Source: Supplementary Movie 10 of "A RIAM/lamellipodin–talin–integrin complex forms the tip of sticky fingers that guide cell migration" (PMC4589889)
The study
The authors use bimolecular fluorescence complementation (BiFC) in living cells to study complexes of an MRL adaptor protein (RIAM or lamellipodin), talin and integrins. Half of Venus (VN) is joined to the adaptor, the other half (VC) to the integrin α-subunit tail; fluorescence appears when the halves come together.

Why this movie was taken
It tests lamellipodin (Lpd), the RIAM paralogue, with integrin αIIbβ3. U2-OS cells express VN-Lpd, αIIb-VCβ3 and mCherry-LifeAct, plated on fibrinogen for 2 h, then filmed live by TIRFM, which shows only what lies close to the coverslip. Red: LifeAct (filamentous actin). Green: BiFC. Left: merged overview, with a box around one protrusion; right: the magnified protrusion as LifeAct, BiFC and overlay. Scale bar 5 µm (overview). No clock is printed; the paper gives 5 s intervals for its live imaging, 12 frames here.

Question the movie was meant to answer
Does the Lpd–integrin BiFC signal appear, where is it relative to actin, and does this change with time?

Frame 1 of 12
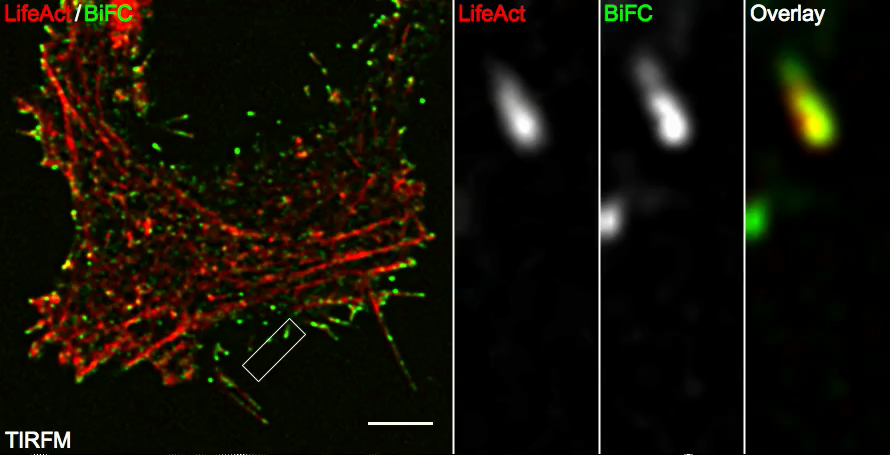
This U2-OS cell is gripping fibrinogen through αIIbβ3, a platelet integrin it has been made to express. Integrins are activated when talin binds the β tail. MRL adaptors such as RIAM can help deliver talin to the membrane, and from other work lamellipodin also binds Ena/VASP proteins, which promote actin filament elongation. Venus halves on lamellipodin and the αIIb tail make BiFC a report of the two being in close proximity. Because the reassembled Venus is usually very stable, the signal marks where complexes are and where they travel better than it reports their dissociation. The movie asks whether these complexes accompany actin as a protrusion changes.

The complexes already exist after two hours of spreading. BiFC is concentrated in puncta at the cell margin and along thin, filopodium-like projections, whereas LifeAct shows long stress fibres crossing the cell body with comparatively little BiFC along them. In the boxed protrusion, actin and complexes overlap in a short finger, both strongest at its end facing the cell-free substrate, probably its tip. A neighbouring BiFC spot has almost no LifeAct, so complexes can sit apart from detectable actin near the coverslip. One frame cannot show whether the finger is growing, or which component arrives first.

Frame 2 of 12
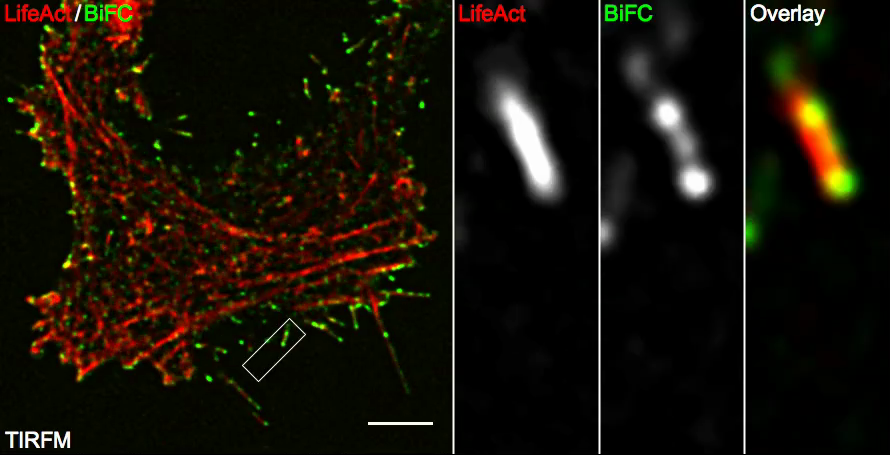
The finger is growing outward, and lamellipodin–integrin complexes travel with its tip. The actin shaft has lengthened and brightened, and its end has advanced roughly 0.6 µm; at the paper's 5 s interval that is about 0.1 µm/s, fast but plausible for filopodial extension driven by polymerisation at the tip. This supports the earlier guess that the outer end is the tip.

BiFC, previously one elongated patch, has resolved into a compact punctum at the new tip and a second one near the old position, with weaker signal between them. Most likely some complexes move with the tip while others stay behind on the shaft, perhaps held by integrin bound to fibrinogen. New complex formation is also possible.

The tip punctum and the actin end together, to within about 0.1 µm. That is too close to tell whether membrane-bound complexes run ahead of the filaments or sit beside them, so this frame shows only that both advance together.

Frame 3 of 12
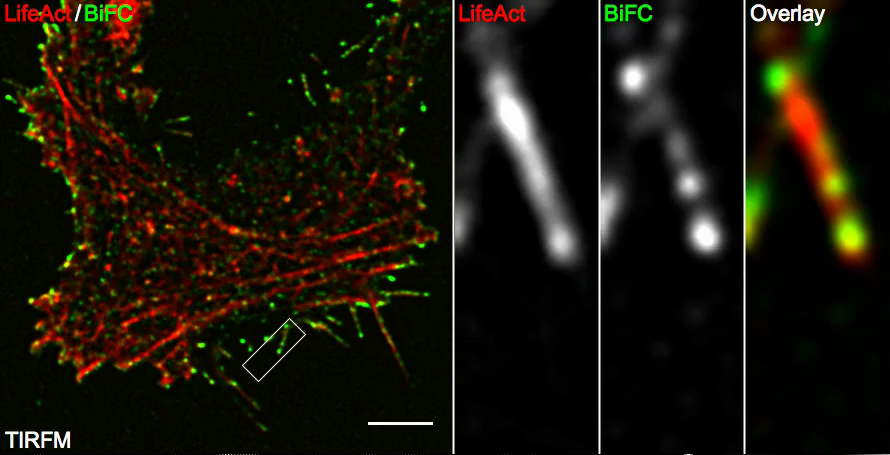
The finger keeps elongating at an undiminished pace, and lamellipodin–integrin complexes stay with its tip: the leading BiFC punctum has advanced another 0.6 µm or so, still about 0.1 µm/s if frames are 5 s apart. This is what polymerisation at the tip would produce, with complexes carried on the advancing membrane. Actin is now densest near the base and thinner distally, apart from a small LifeAct concentration at the tip.

LifeAct reaches only about 0.1 µm beyond the tip punctum, so neither actin nor complexes can be said to lead.

A smaller punctum lies almost where the tip was one frame ago, while the former shaft punctum has faded from its place. Either the tip left complexes behind, or the shaft punctum moved forward; this interval cannot separate them. A BiFC spot brightens beside the base, perhaps through clustering or closer membrane contact. A faint second actin strand now diverges there toward the neighbouring BiFC patch, which has brightened and acquired LifeAct.

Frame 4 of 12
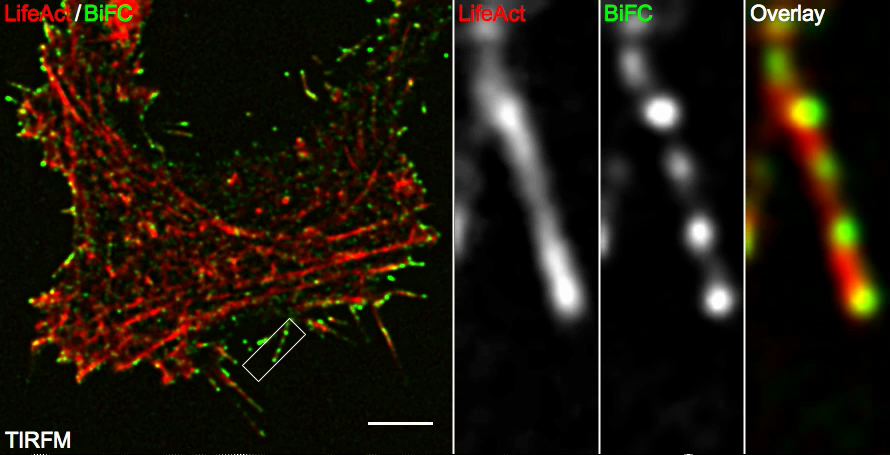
The finger keeps extending, and lamellipodin–integrin complexes now form a string of puncta from its base to its tip. The leading punctum advanced about 0.75 µm, slightly more than before, or roughly 0.15 µm/s at 5 s intervals. LifeAct, densest near the base a frame ago, now has a second dense stretch in the distal shaft with a thinner middle between them. LifeAct rose by about 30% over the whole cell in this interval, so overall brightness says little, but the shift in distribution is consistent with filament assembly and bundling distally, although closer contact of the tip with the coverslip would also brighten it.

A strong BiFC punctum again sits almost where the tip was one frame ago, so deposition of complexes held by fibrinogen-bound integrin remains possible. The bright spot beside the base has dimmed but a punctum remains there, and a stronger one stands about 0.5 µm outward on the shaft, where weak BiFC was already present. Complexes moving tipward, perhaps by actin-linked transport, or local clustering would both give this pattern.

The neighbouring BiFC patch lengthens and brightens along its own strand, just outside the magnified field, and LifeAct extends with it. Complexes are accumulating there, probably on a second protrusion taking shape beside the finger.

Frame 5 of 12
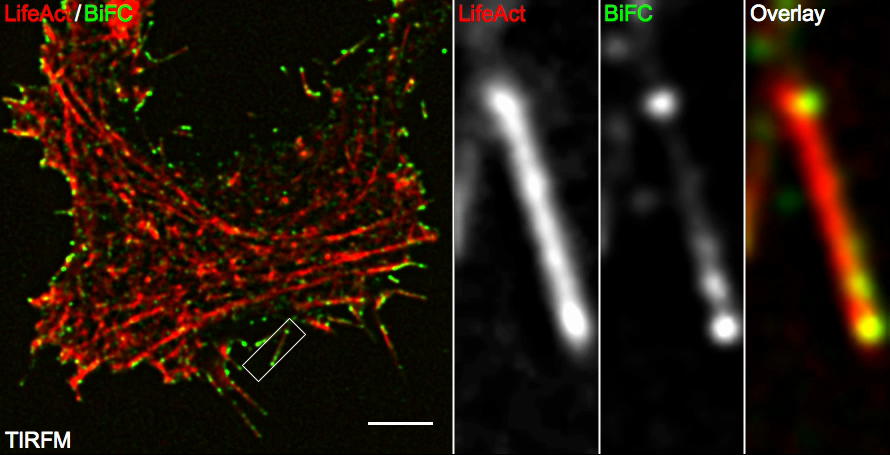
The finger is still extending but has slowed: its tip punctum advances only about 0.3 µm, roughly 0.06 µm/s at 5 s intervals, less than half the previous pace. Actin meanwhile fills in the thinner middle of the shaft, until its density is nearly even from base to tip. LifeAct brightened by about 20% across the whole cell, and only the mid-shaft gain exceeds that. Filament assembly or bundling therefore probably continues behind the tip, although the shaft settling closer to the coverslip would also brighten LifeAct.

Lamellipodin–integrin complexes do not follow that gain in actin. BiFC stays strong at the tip, but the mid-shaft punctum has gone and the next one outward has left its former position. A dimmer punctum now lies about 0.5 µm behind the tip. This argues against long-lived deposits anchored to fibrinogen along the shaft and fits complexes catching up with the slowing tip, though loss from the evanescent field plus fresh clustering remains possible.

The base punctum is dimmer and nearly stationary, so tipward movement is not shared by all complexes. On the neighbouring strand, just outside the magnified field, BiFC stays strong while LifeAct along it rises.

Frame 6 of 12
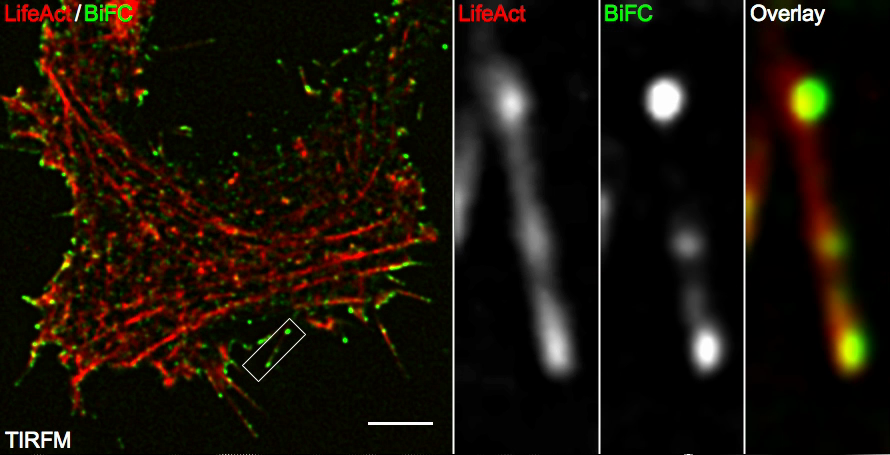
The finger barely lengthens now, about 0.2 µm or 0.04 µm/s at 5 s intervals, and instead swings by roughly 6° around its base. A tip that sweeps sideways is probably not yet firmly anchored to fibrinogen, despite its lamellipodin–integrin complexes. LifeAct dims by about a quarter across the whole cell, so part of the finger's dimming is not its own. The loss beyond that is greatest in the mid-shaft, which drops by roughly half while the tip and base persist. Because the mid-shaft gain reversed within one interval, I lean toward the shaft changing its distance from the coverslip, more than toward sustained bundling, though filament loss is possible.

Complexes remain strong at the tip as shaft actin dims, and the base punctum brightens sharply without moving, probably through clustering or closer membrane contact. The punctum just behind the tip is gone, and the tip punctum has elongated, consistent with merging. Another punctum lies about 1.2 µm behind the tip, where there was a weak shoulder, so local clustering fits; rearward movement of the earlier punctum would also fit, so tipward transport remains unproven.

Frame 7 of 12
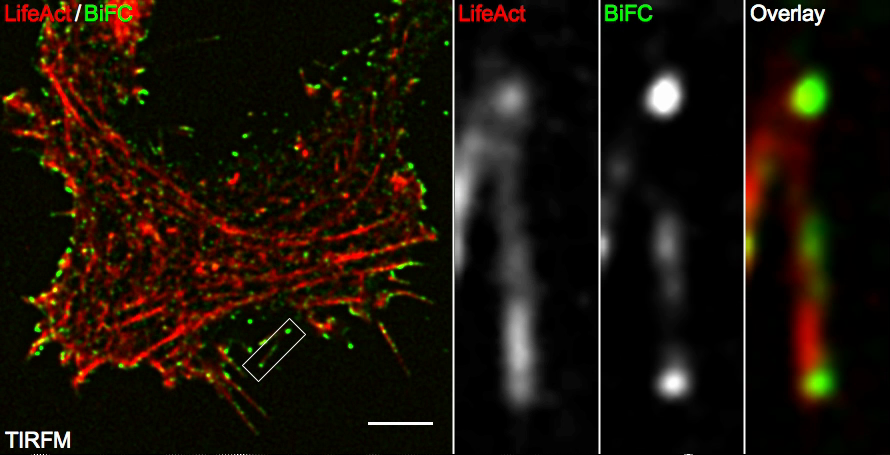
The finger resumes lengthening, by about 0.4 µm (roughly 0.07 µm/s at 5 s intervals), while swinging another 8° or so around its nearly stationary base. The slowdown was therefore a pause, and the distal finger is still not firmly held by fibrinogen. Actin is now concentrated in the segment just behind the tip and fades toward the base, which fits renewed polymerisation at the tip, although that segment pressing closer to the coverslip would look similar.

Lamellipodin–integrin complexes still mark the tip, but their punctum is rounder and dimmer, so any merging there did not build a lasting accumulation. The actin-rich segment carries little BiFC, so complex density does not simply follow actin. The mid-shaft punctum swings sideways with the shaft but hardly changes its distance from the base as the tip pulls away. That argues against anchorage to fibrinogen and, for this punctum, against tipward transport. The base punctum stays bright, while the neighbouring strand gains LifeAct and a faint new BiFC spot.

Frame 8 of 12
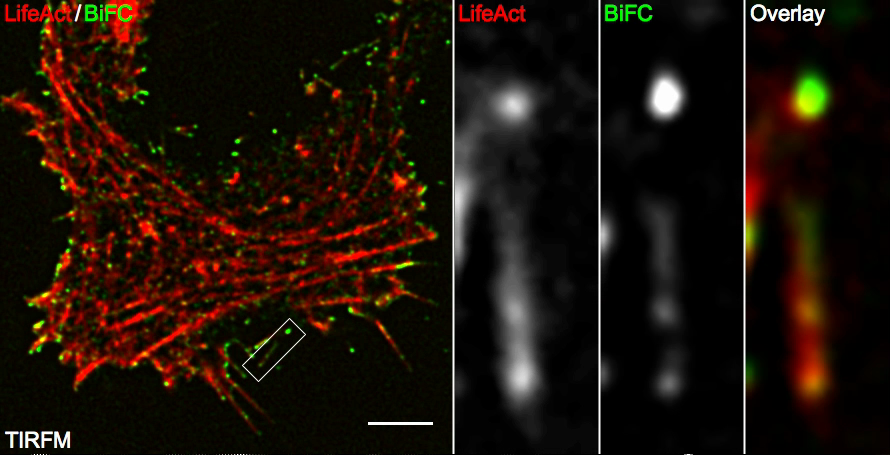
The tip's lamellipodin–integrin complexes disperse while actin there persists. Their punctum dims by more than half and stops advancing, yet LifeAct beside it becomes a compact bright spot. Lifting of the tip from the coverslip should dim both labels, and bleaching should not spare the still-bright base punctum. Because reassembled Venus is stable, complexes have more likely spread along the membrane than come apart.

The dense actin end has not advanced either, so extension has paused for both. A very faint LifeAct tail reaches about 0.5 µm past the tip punctum, perhaps a few filaments, but it is too weak to show that actin pushed ahead while the complexes lagged. The swing has nearly stopped, but one interval cannot show firm anchorage.

The mid-shaft punctum thins into a streak, and a punctum appears about 0.8 µm behind the tip, within the formerly BiFC-poor, actin-rich segment. Complexes may have drifted outward from the earlier shoulder or been redistributed from the tip. The neighbouring strand's faint new spot did not last.

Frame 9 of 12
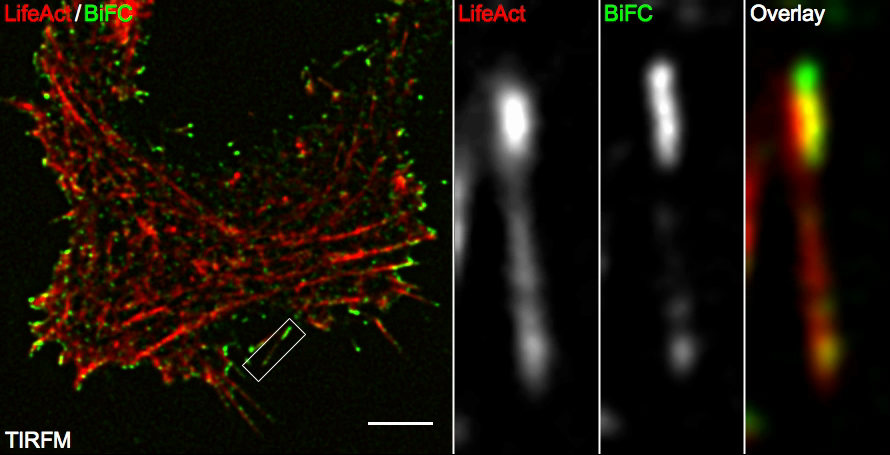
The finger switches from growth to retraction. Its tip punctum of lamellipodin–integrin complexes and the brightest tip actin both move back about 0.35–0.4 µm, roughly 0.07 µm/s at 5 s intervals; the outermost actin withdraws less, about 0.2 µm, and the shaft tilts a few degrees. Retrograde actin flow probably now outpaces tip polymerisation. The dispersal of tip complexes came one interval earlier, but this order does not prove cause. The tip keeps a modest punctum of complexes, so it does not lose them as it retreats.

The base changes most: its round punctum becomes a streak about 1.1 µm long, extending mostly tipward, while LifeAct brightens and elongates beside it even though LifeAct dims over the rest of the cell. This gain in both labels fits a base adhesion lengthening along the actin bundle, perhaps under tension, though closer membrane contact could contribute. The BiFC extends past the dense actin at the cell-facing end.

Mid-shaft BiFC nearly vanishes while actin remains. Those complexes may have flowed baseward into the streak, but dispersal and fresh clustering remain possible.

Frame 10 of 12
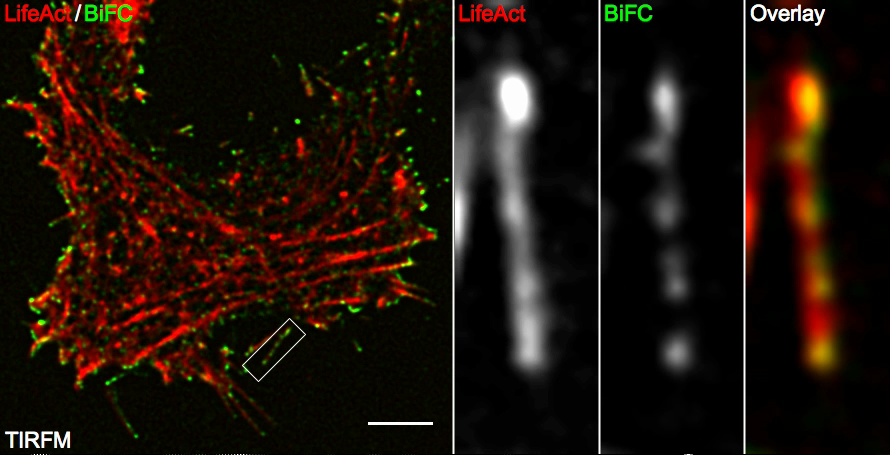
The finger's lamellipodin–integrin complexes spread out from the base into a chain along the shaft, while retraction of the tip complexes stalls. The base streak splits and dims to a shorter punctum with a weak spot beside it. LifeAct at the base looks as bright as before and compacts toward the cell, but LifeAct rose by about a quarter over the whole cell; allowing for that, actin and complexes at the base fall by similar amounts, so some lifting from the coverslip cannot be excluded. My earlier idea of a lengthening base adhesion now looks weak, since the streak lasted only one interval.

BiFC puncta now sit roughly 0.6–0.8 µm apart along the shaft. Two lie near faint BiFC already there a frame ago, so local clustering fits at least as well as tipward transport from the streak. Shaft LifeAct exceeds the cell-wide rise mainly in the half nearer the base, where closer contact with the coverslip may contribute.

The tip punctum holds its distance from the base, but the LifeAct beyond it shortens by about 0.1–0.2 µm. Filament loss or rearward flow there probably continues while the complexes stay put, perhaps through transient integrin attachment to fibrinogen.

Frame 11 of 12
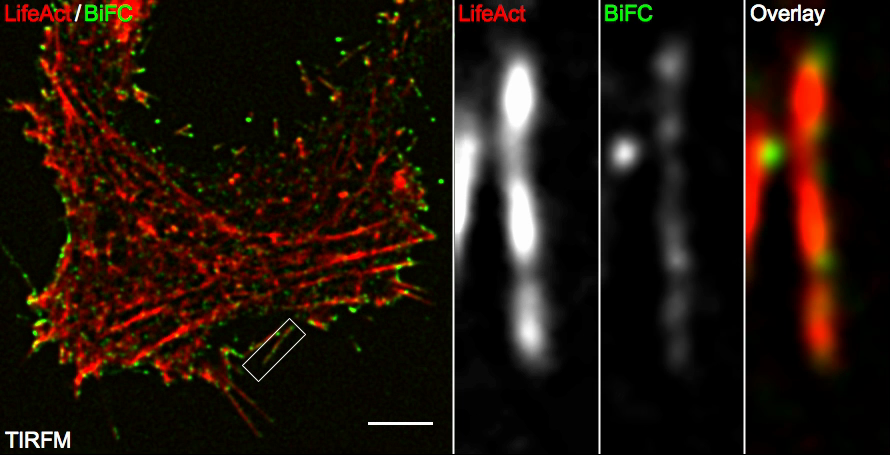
Lamellipodin–integrin complexes lose their clustering along the finger while its actin becomes denser. The base and tip puncta, strong a frame ago, give way to a faint, nearly continuous BiFC line, yet LifeAct brightens into three dense segments. Lifting from the coverslip should dim both labels, and BiFC elsewhere at the cell margin stays bright, so the complexes have probably spread along the membrane or left the finger. The weak clusters that remain tend to sit beside the densest actin, most clearly on either side of the base segment.

The actin end hardly moves, so retraction remains stalled without a dense tip cluster. That weakens my suggestion that such complexes were holding the tip to fibrinogen.

A compact BiFC punctum now abuts the neighbouring strand, whose actin has also increased. It lies about 0.4 µm from the weak spot seen beside the base, so complexes may have moved across and concentrated there, though fresh clustering would look the same.

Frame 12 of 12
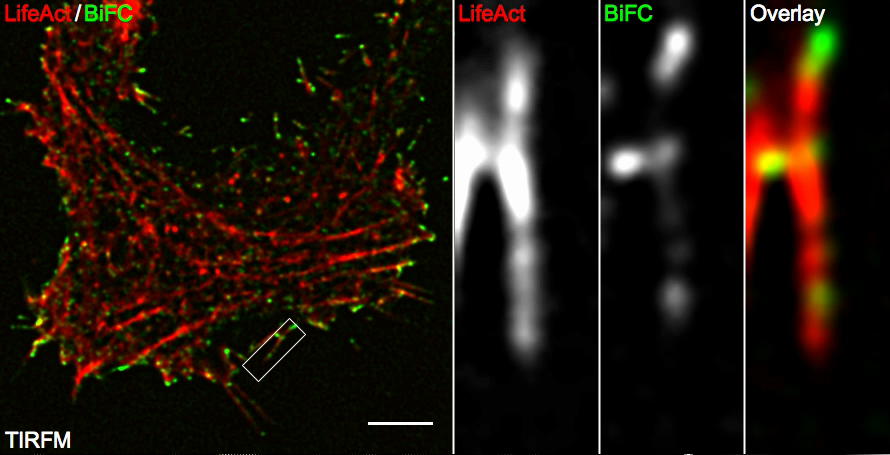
The finger's lamellipodin–integrin complexes recluster at its base while its tip stays almost stalled. A strong, elongated punctum appears at the cell-facing end, about 0.3 µm cellward of the weak cluster there a frame ago and roughly 0.65 µm cellward of the base punctum before that. LifeAct is faint at this site, so closer coverslip contact of an actin-rich base does not readily explain it. Recovery within one interval makes lasting loss of complexes unlikely; clustering on the membrane or arrival from the cell body is more plausible.

The actin end withdraws by 0.1 µm or less, too little to call renewed retreat. The outermost clear BiFC punctum lies roughly 0.6 µm behind it, so complexes no longer mark the very end. The dense mid-shaft actin now sits about 0.35 µm nearer the base, consistent with rearward flow, though local assembly could look similar.

The neighbouring strand's actin now meets the finger's in a dense junction, and a weak BiFC bridge links its nearly stationary punctum to one on the shaft. Fainter actin already ran from this strand to the finger's base at several earlier times, so the two may be arms of one fork that has thickened, as well as separate protrusions joining; overlap below TIRF resolution is also possible. Over the movie, complexes associate with the actin-rich protrusion but repeatedly redistribute independently of local actin density.

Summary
Integrin αIIbβ3 grips fibrinogen, and from other work MRL adaptors such as lamellipodin can link integrins and talin to actin assembly. Here reassembled Venus marks lamellipodin–integrin complexes near the coverslip. Times assume 5 s intervals.

From 0 to 30 s, the boxed filopodium-like finger extended by about 3 µm (mean about 0.1 µm/s), slowing at 15–25 s and then resuming. Tip polymerisation probably drove this. Complexes stayed at or near the advancing tip, with changing puncta along the shaft. Between 20 and 30 s the finger also swung about 14° around a nearly fixed base. A second strand, largely outside the magnified field, gained actin and BiFC of its own.

At 35 s the tip cluster dimmed by more than half and stopped advancing; by 40 s the tip had retracted by about 0.35 µm, probably because retrograde flow outpaced assembly. It then stayed nearly stalled to 55 s. Meanwhile the base cluster became a streak (40 s), split (45 s), faded (50 s) and returned further cellward (55 s). Stable Venus makes redistribution likelier than repeated assembly and dissociation.

Two cell-wide changes limit the reading: LifeAct brightness rises and falls by 20–30% between frames over the whole cell, and BiFC falls by about 40–50% over the movie, probably through bleaching. Only changes beyond these belong to the finger.

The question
This movie answers the question partly. The BiFC signal is present from frame 1, in puncta at the cell margin and on thin projections, with comparatively little along stress fibres, so first appearance was not filmed. In the finger, complexes mark the tip and discontinuous shaft puncta, overlapping actin without matching its density (frames 4, 7, 9). The companion movie of lamellipodin with α5β1 also shows BiFC at the tip of a growing protrusion.

The pattern clearly changes: tip puncta advance in frames 1–7, dim in frame 8, retreat in frame 9 and no longer mark the actin end in frame 12. The movie does not show whether complexes lead or follow actin (their ends coincide to about 0.1 µm during growth), whether they cause protrusion, or whether integrins are active. It follows one finger closely, without a binding-deficient BiFC control.

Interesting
1. Tip complexes dispersed one interval before retraction, perhaps reflecting reduced support for elongation or adhesion. In U2-OS cells depleted of lamellipodin, myosin-X tip complexes were more mobile and, rarely, spread along the shaft, although integrin activation at tips did not need lamellipodin [PMC10022686]. Confidence in the order is moderate, but in causation low, because the tip later stalled without a dense cluster. Many fingers could be filmed faster, then lamellipodin acutely recruited to or removed from tips.

2. The finger swung around a BiFC-rich base while its shaft complexes moved with it, suggesting firmer attachment at the base than along the shaft. The swing is clear; adhesion is a guess, especially as the base cluster later reorganised. BiFC alone is no evidence of grip: in the companion movie, RIAM complexes with ligand-binding-defective αIIbβ3 still mark thin projections. Talin or vinculin imaging, interference reflection microscopy and an αIIbβ3-blocking antibody could test it.

3. The neighbouring strand's actin formed a dense junction with the finger's by frame 12, with BiFC at and across it. Faint actin had linked them near the base in frames 3–5 and 7–8, so this may be a thickening fork as easily as two protrusions merging. Complexes might gather at such junctions, but confidence is low: TIRF cannot separate joining from close apposition. Super-resolution imaging with a membrane marker, over many encounters, would test this.

